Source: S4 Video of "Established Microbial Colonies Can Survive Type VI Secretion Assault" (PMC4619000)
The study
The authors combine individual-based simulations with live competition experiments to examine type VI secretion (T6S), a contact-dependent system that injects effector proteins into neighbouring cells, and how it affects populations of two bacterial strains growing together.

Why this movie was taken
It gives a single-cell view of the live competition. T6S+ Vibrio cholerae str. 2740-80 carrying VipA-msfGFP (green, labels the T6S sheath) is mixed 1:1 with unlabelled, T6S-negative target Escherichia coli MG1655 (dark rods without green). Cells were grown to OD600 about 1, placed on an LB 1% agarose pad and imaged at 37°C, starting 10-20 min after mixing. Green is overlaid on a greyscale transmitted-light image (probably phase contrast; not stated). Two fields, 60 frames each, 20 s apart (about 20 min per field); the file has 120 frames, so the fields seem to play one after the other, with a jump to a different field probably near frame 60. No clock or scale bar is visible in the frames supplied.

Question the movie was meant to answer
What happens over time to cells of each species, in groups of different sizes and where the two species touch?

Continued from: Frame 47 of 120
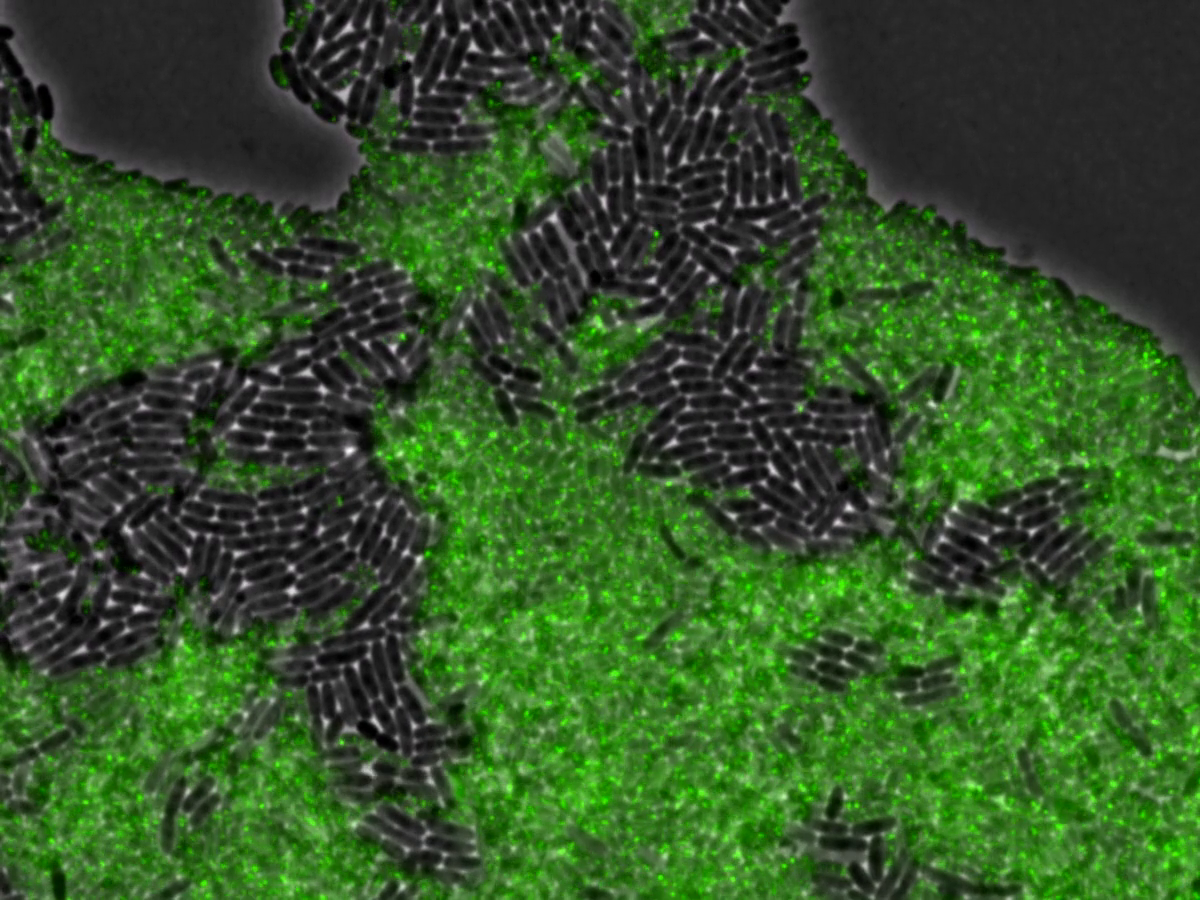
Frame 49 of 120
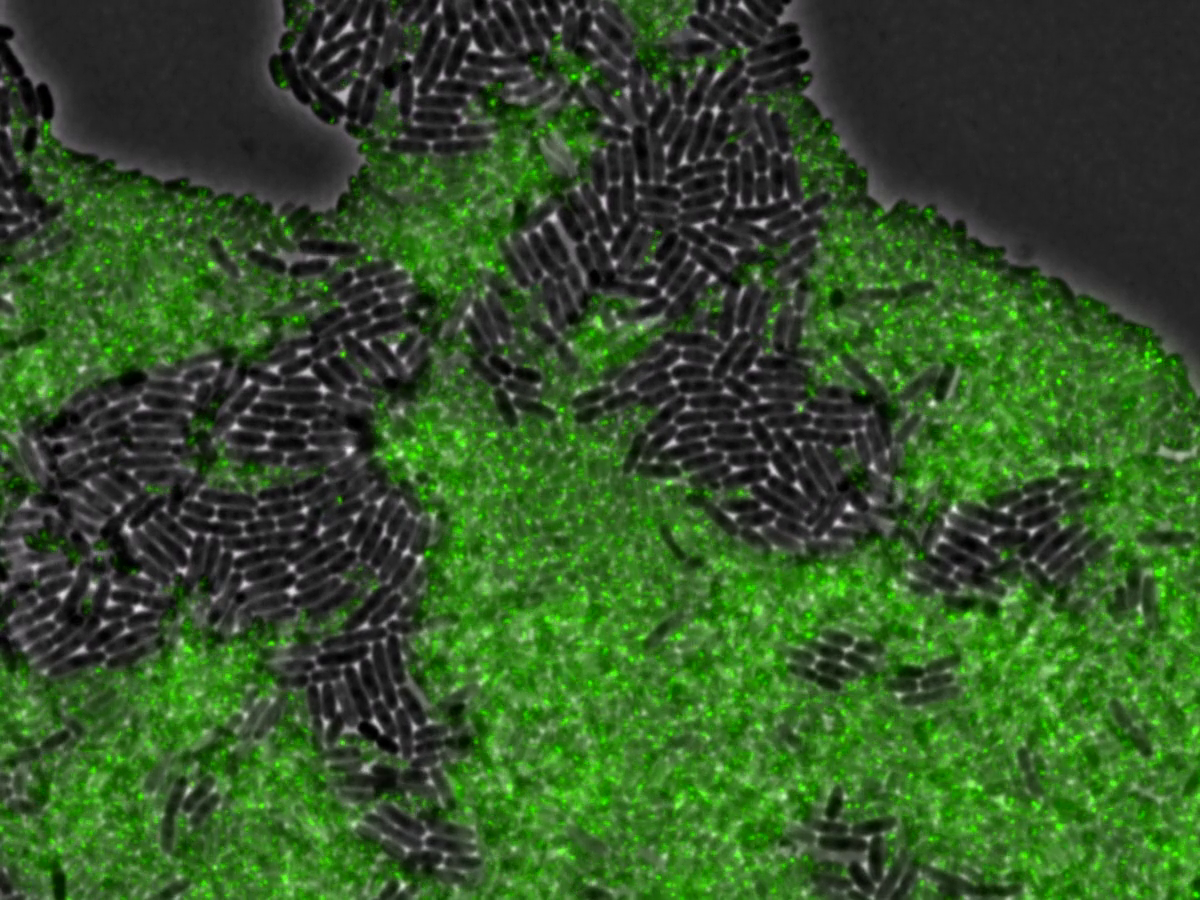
The attackers keep removing exposed *E. coli* and injured patches grow, while cells deeper among kin change little over these 40 s. In the short chain at the upper edge of the left raft, next to the lawn, a rod vanishes within a single 20 s sample and leaves a bright gap, with its neighbours shorter or displaced around it. Its envelope has probably failed and released the cytoplasm. Each such loss may also open a path for *V. cholerae* to reach the next *E. coli*.

In the lower left raft, the dark bodies that have just formed merge into one larger dark mass. Either neighbouring rods are being injured in turn, or one dying cell is swelling and lifting over the others; without a viability marker these cannot be told apart.

The condensed single below the right-hand raft and the compact dark body at the lower left raft's border both persist, so clearance remains slow for some injured cells. The small central clusters still hold dense rods.

VipA-msfGFP foci still redistribute, consistent with continuing sheath turnover.

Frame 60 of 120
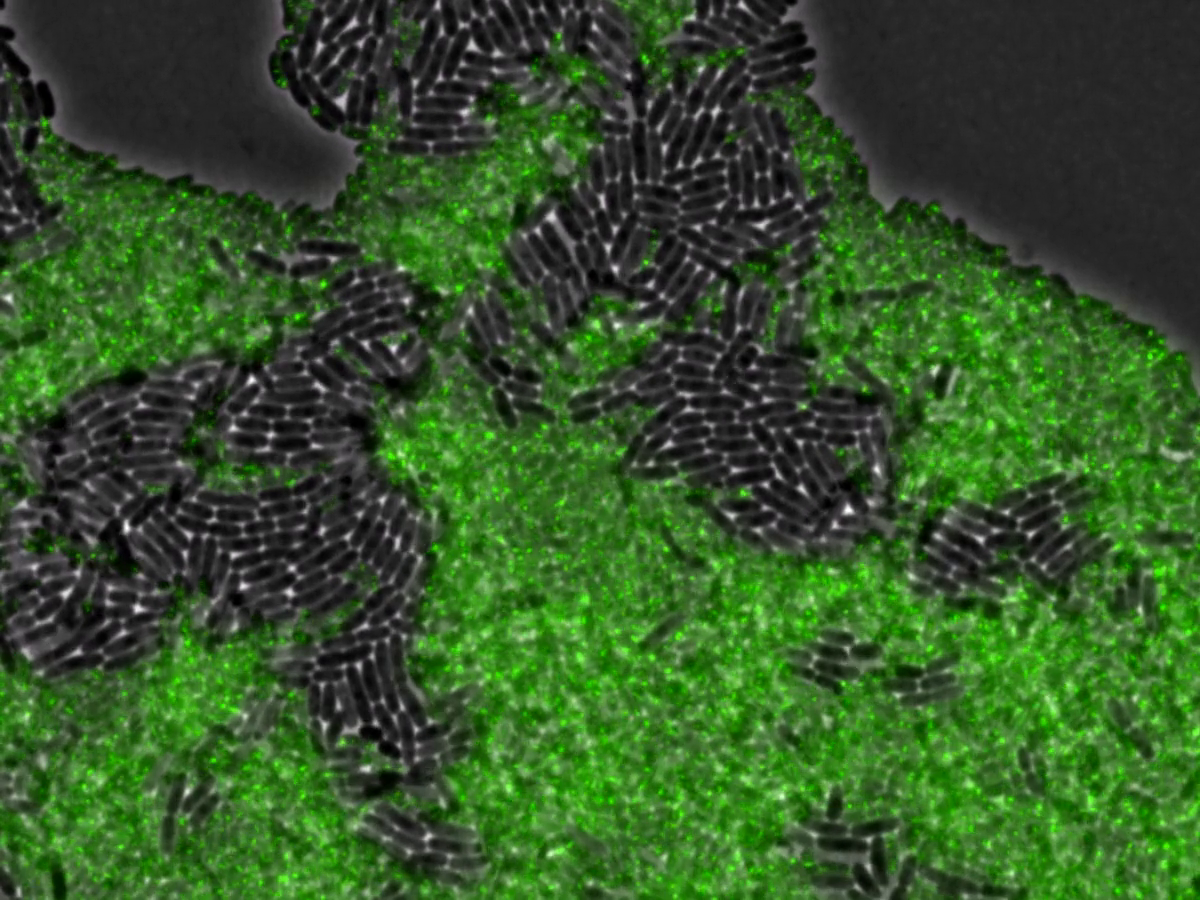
The attackers are now wearing down even the small *E. coli* clusters, while the big rafts stay largely intact. Over these 220 s the left of the two central clusters loses its tidy packing, and in the last 20 s a rod on its lower right side is lost, leaving a bright gap. This fits a group so small that nearly every cell touches *V. cholerae*, so kin shielding delays death but does not prevent it. At the right-hand raft's outer edge two more dark bodies form abruptly a little over 2 min in, probably border cells rounding up, and the dark mass in the lower left raft grows modestly.

The thin, dark single below the right-hand raft becomes fainter, so the condensed state noted earlier may be a slow step toward clearance and not a stable end point.

VipA-msfGFP foci keep redistributing, and the colony's margins still creep into open agar, at about half their starting pace. *E. coli* cover now falls slightly, so its growth no longer makes good its losses here. Near 20 min, the pattern supports damage tracking exposure: raft interiors mostly survive, while many singles and border cells have been lost.

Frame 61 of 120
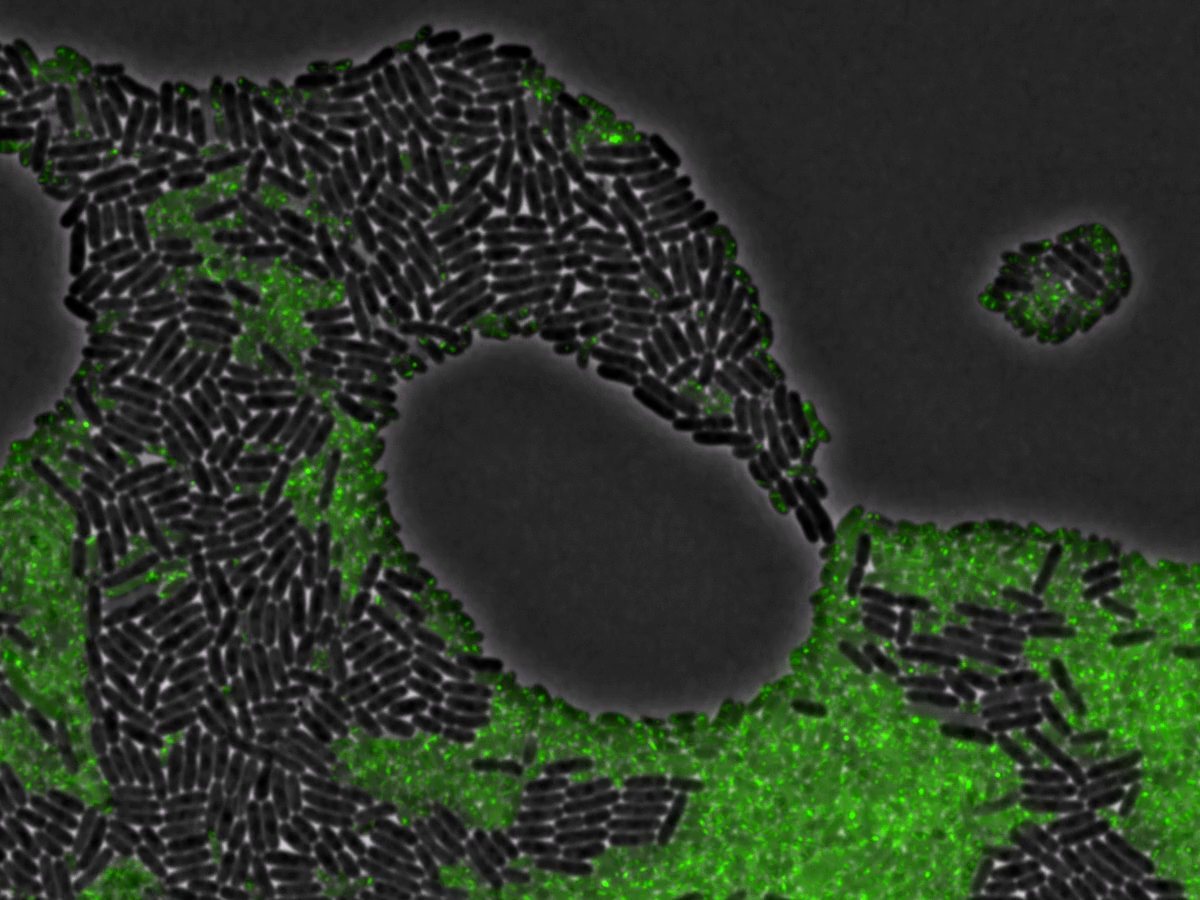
The contest restarts here in a second population, so the differences from the last frame are not 20 s of biology and no cell can be followed across the jump. Nearly all *E. coli* are dense, dark, sharply outlined rods, with few ghosts or condensed bodies, which suggests an early stage with little accumulated killing. A few pale rods, such as one just above the small cluster below the enclosed gap, may already be injured.

The geometry is partly reversed. On the left, *E. coli* forms one broad connected raft, and *V. cholerae* is confined to pockets within it, a band along its left flank and thin rows along its outer edge. These small groups still carry VipA-msfGFP foci, so even outnumbered attackers appear armed. On the right, *E. coli* singles and loose clusters sit in a *V. cholerae* lawn, and a detached island mixes both species.

If contact limits killing, losses should concentrate around the pockets and among the scattered rods. Open agar around the raft, the island and the gap also leaves both species room to grow.

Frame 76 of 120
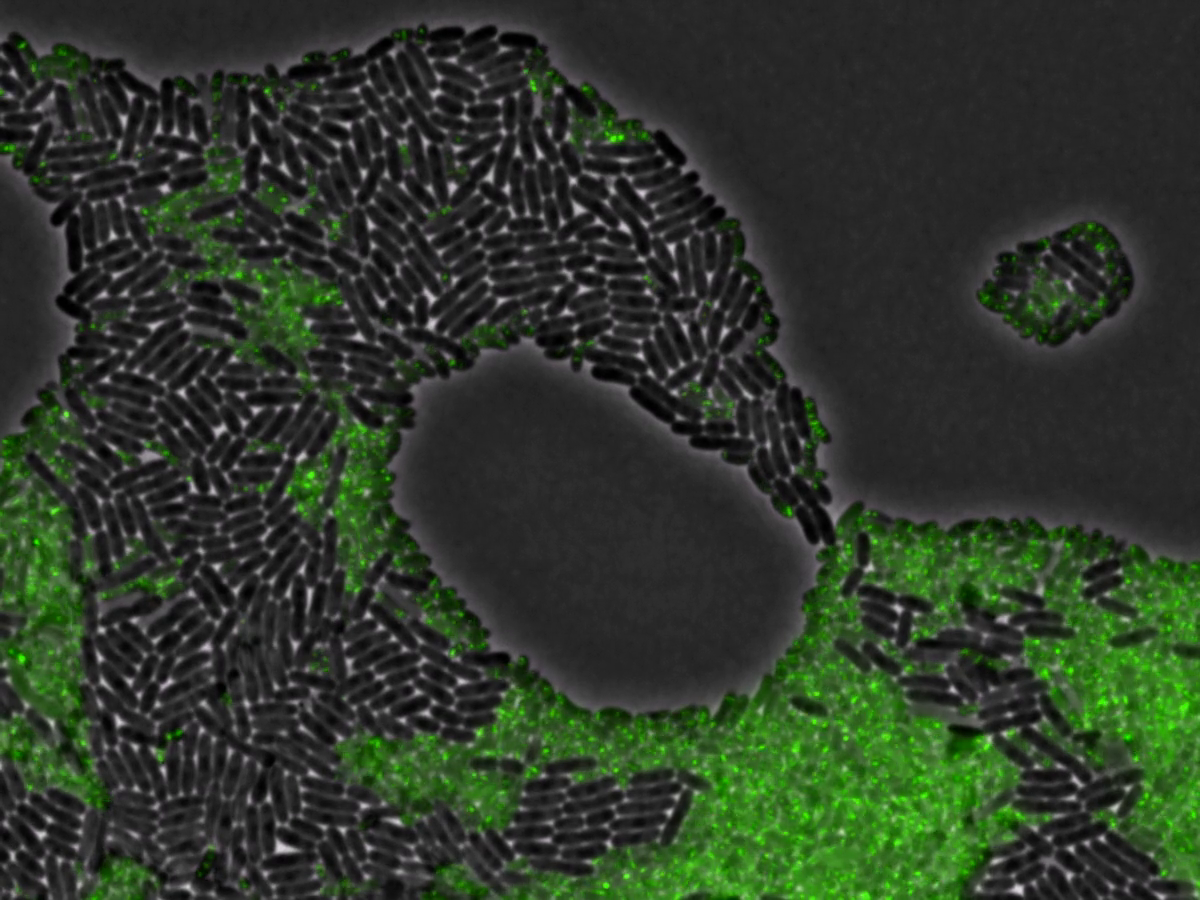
The scattered *E. coli* in the right-hand lawn are now dying, while the broad raft mostly survives and expands. Within these 5 min, a single rod near the lawn's outer margin stays dense for over 3 min, then becomes a pale ghost within about 40 s, and another beside the loose cluster empties within a single 20 s sample in the last minute. Their weakened envelopes have probably failed abruptly and released cytoplasm. Other cluster cells turn into dark, rounded bodies, at least two of them within 20 s, probably spheroplast-like cells swelling or lifting out of plane as the wall is cut. One near the cluster's lower right stays dark for about 100 s and then clears within 20 s, leaving a pale patch, so rounding can precede lysis.

*V. cholerae* keeps its VipA-msfGFP foci around and within the loose cluster, without a clear rise, so the deaths do not depend on a visible burst of sheath assembly.

Most raft cells stay dense even around enclosed attacker pockets, although dark bodies begin to appear in the raft's lower part near the end. The raft pushes into open agar and the gap, carrying attached *V. cholerae* with it. *E. coli* cover across the field rises by about 3%, so growth outpaces its losses.

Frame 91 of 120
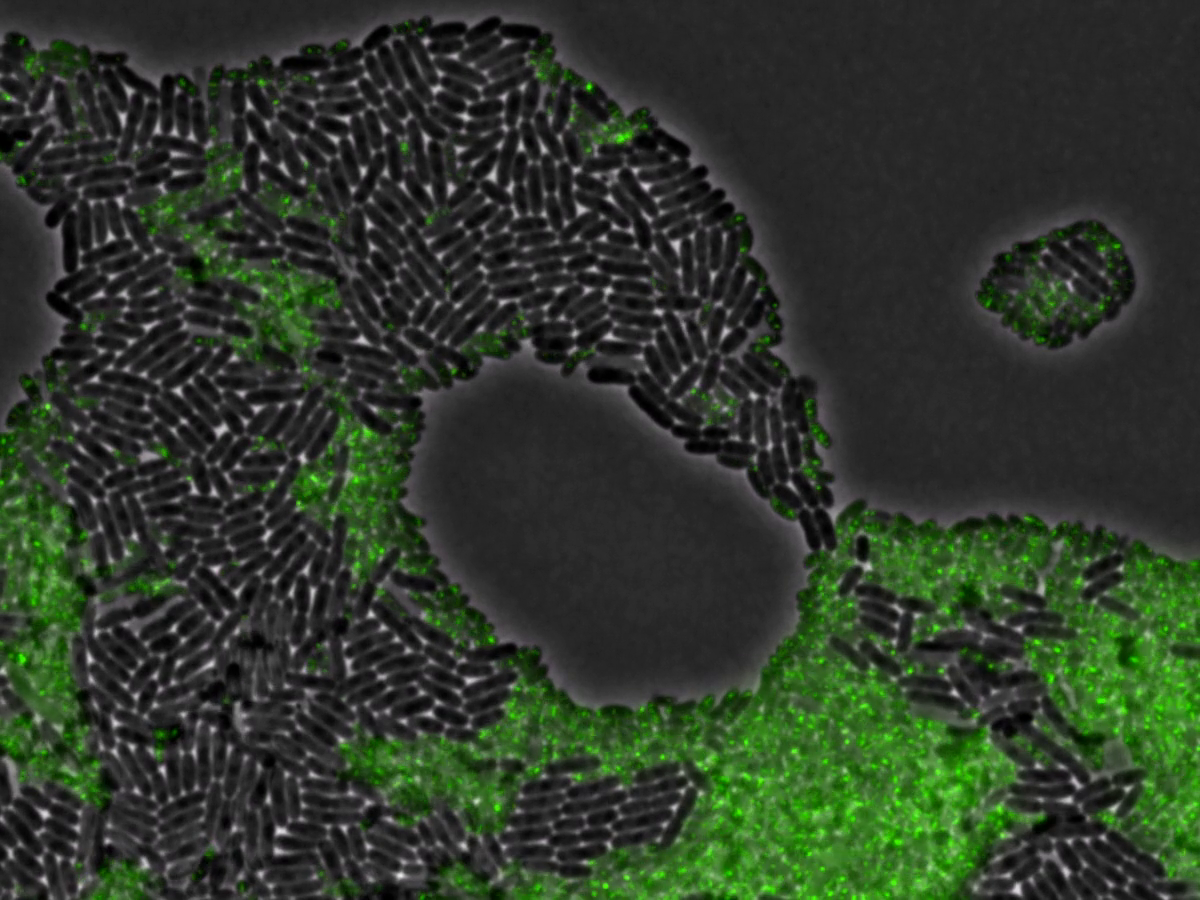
The attackers are clearing isolated *E. coli* from the right-hand lawn, and two lone rods die differently over these 5 min. The one nearest the gap stays dense for about 40 s and is gone within the next 40 s, consistent with lysis and emptying. Another, farther out, loses its rod outline at about the same time but becomes a dark, irregular body that persists for at least 3 min. Its wall has probably failed while some contents stay enclosed, so losing rod shape need not mean prompt clearance.

In the loose cluster, crossed rods become disordered and dark bodies form between them within the first 2 min, so injury is reaching beyond its outer cells. Dark bodies also grow in the lower part of the broad raft. Some lie beside attacker pockets, where contact makes T6S hits likely. Others are about a cell length or more from any visible VipA-msfGFP, so hidden attackers, cells tipped upright by crowding, or cells hit earlier and carried inward are all possible. Most raft cells and the compact lower block remain dense, as kin shielding predicts.

The raft still spreads outward, and the gap shrinks by about a tenth as both species' margins advance, probably through growth. The detached mixed island also grows, by about 5%.

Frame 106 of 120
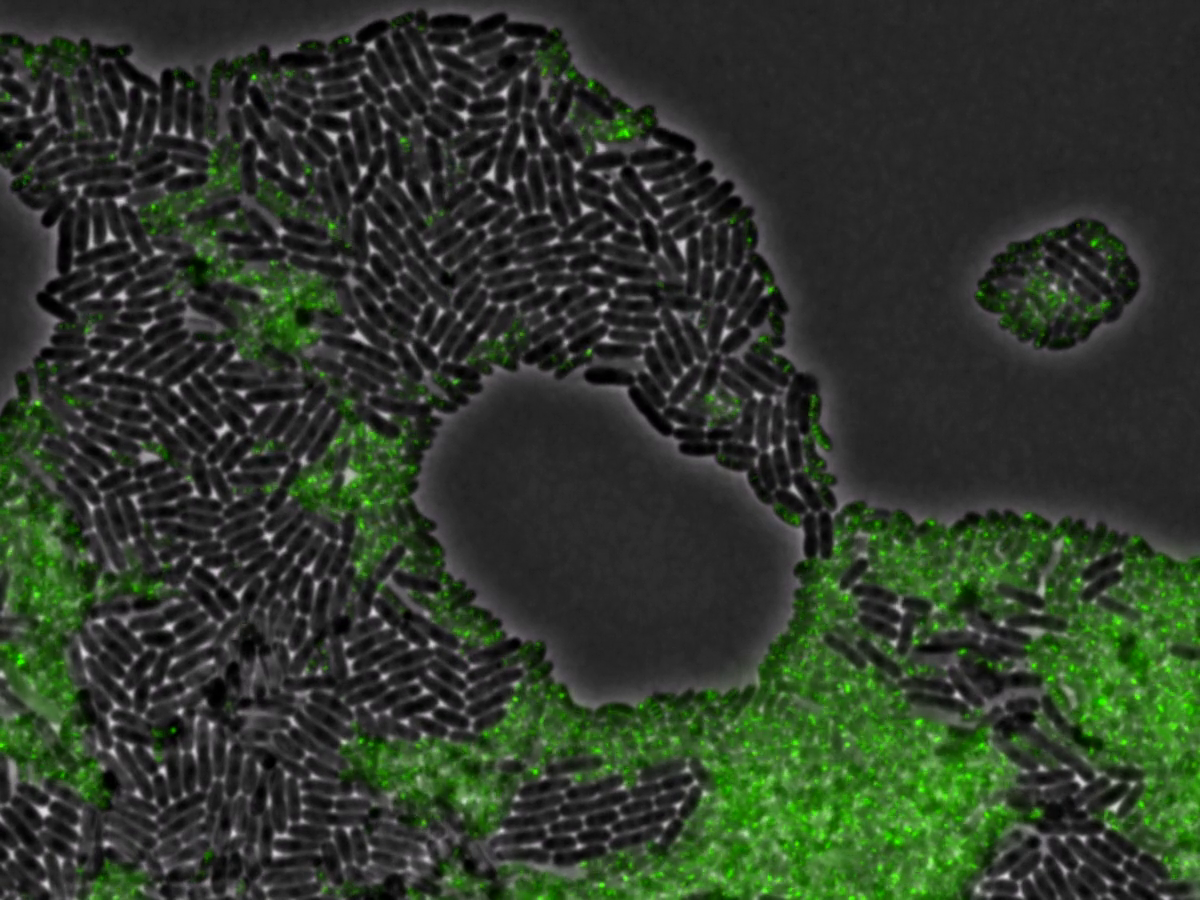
The attackers are now eroding the broad *E. coli* raft from its enclosed pockets, though its growth still masks the loss. Beside the thin *V. cholerae* strip on the raft's left flank, crossed rods lose their outlines within the first 1-2 min and leave a blurred patch, where VipA-msfGFP signal rises only slightly. In the pocket next to the gap, a pale opening that already lay between two rods doubles in area while those rods persist, so it cannot be read as a fresh lysis. A short, dark cell where the raft tip meets the lawn persists for over 3 min, then disappears within about 40 s. In the loose cluster a rod gives way to a bright gap in a single 20 s sample, as expected of sudden lysis.

Compact dark bodies also enlarge or newly appear in the raft, some beside pockets, probably as walls fail. Those in its crowded lower interior lie farther from visible attackers, so growth pressure may instead have tipped some cells upright.

The loose cluster in the lawn stays disordered, while the compact lower block remains mostly dense. The gap shrinks by about a tenth as its margins advance, and *E. coli* cover across the field still rises, since most raft cells remain intact.

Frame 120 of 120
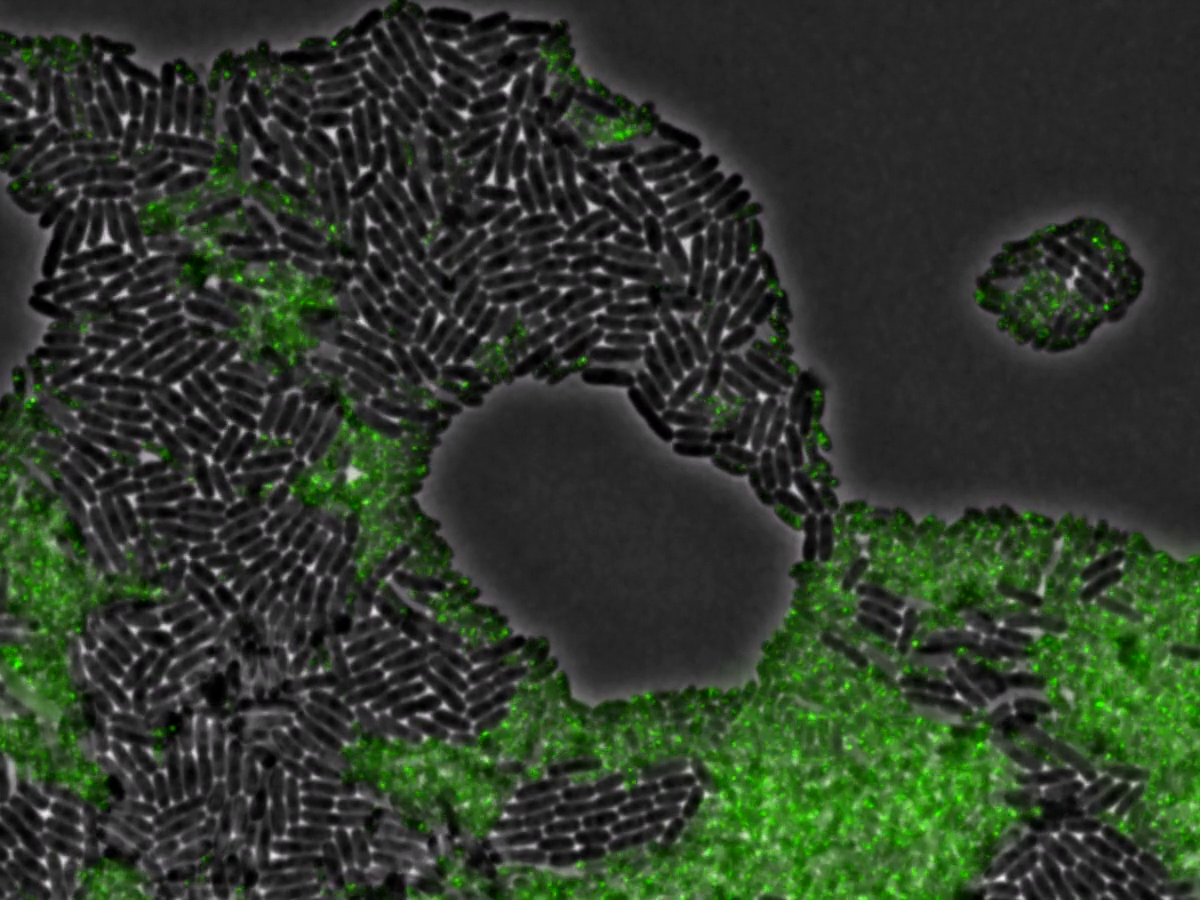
The attackers finish this contest as they ran it, removing exposed *E. coli* while the large groups hold. Along the outer side of the loose cluster's lower arm, a rod that had already dimmed gives way to a bright gap midway through these 280 s, consistent with lysis. Soon after, one of two rods lying end to end at the cluster's lawn-facing edge turns pale within 20 s but keeps a faint outline, as if its contents leaked before the envelope broke up. In the cluster's upper part, a short rod changes shape and clears over about 2 min. The condensed body at the tip of the lower arm, dark throughout earlier samples, clears within about 80 s near the end, whereas the dark body above the cluster persists. Condensed remnants therefore last for very different times.

The compact lower block stays dense and ordered, and most raft cells survive while the raft edges outward and the gap shrinks by about 7%. The pale opening in the pocket beside the gap remains, so neighbours do not promptly fill every free space.

Across both fields, losses concentrate at contacts and in small groups, supporting contact-limited killing, with kin shielding and growth preserving large rafts. Dark bodies in raft interiors do not fit so simply. Without a T6S-negative attacker here, attributing each death to T6S remains an inference.

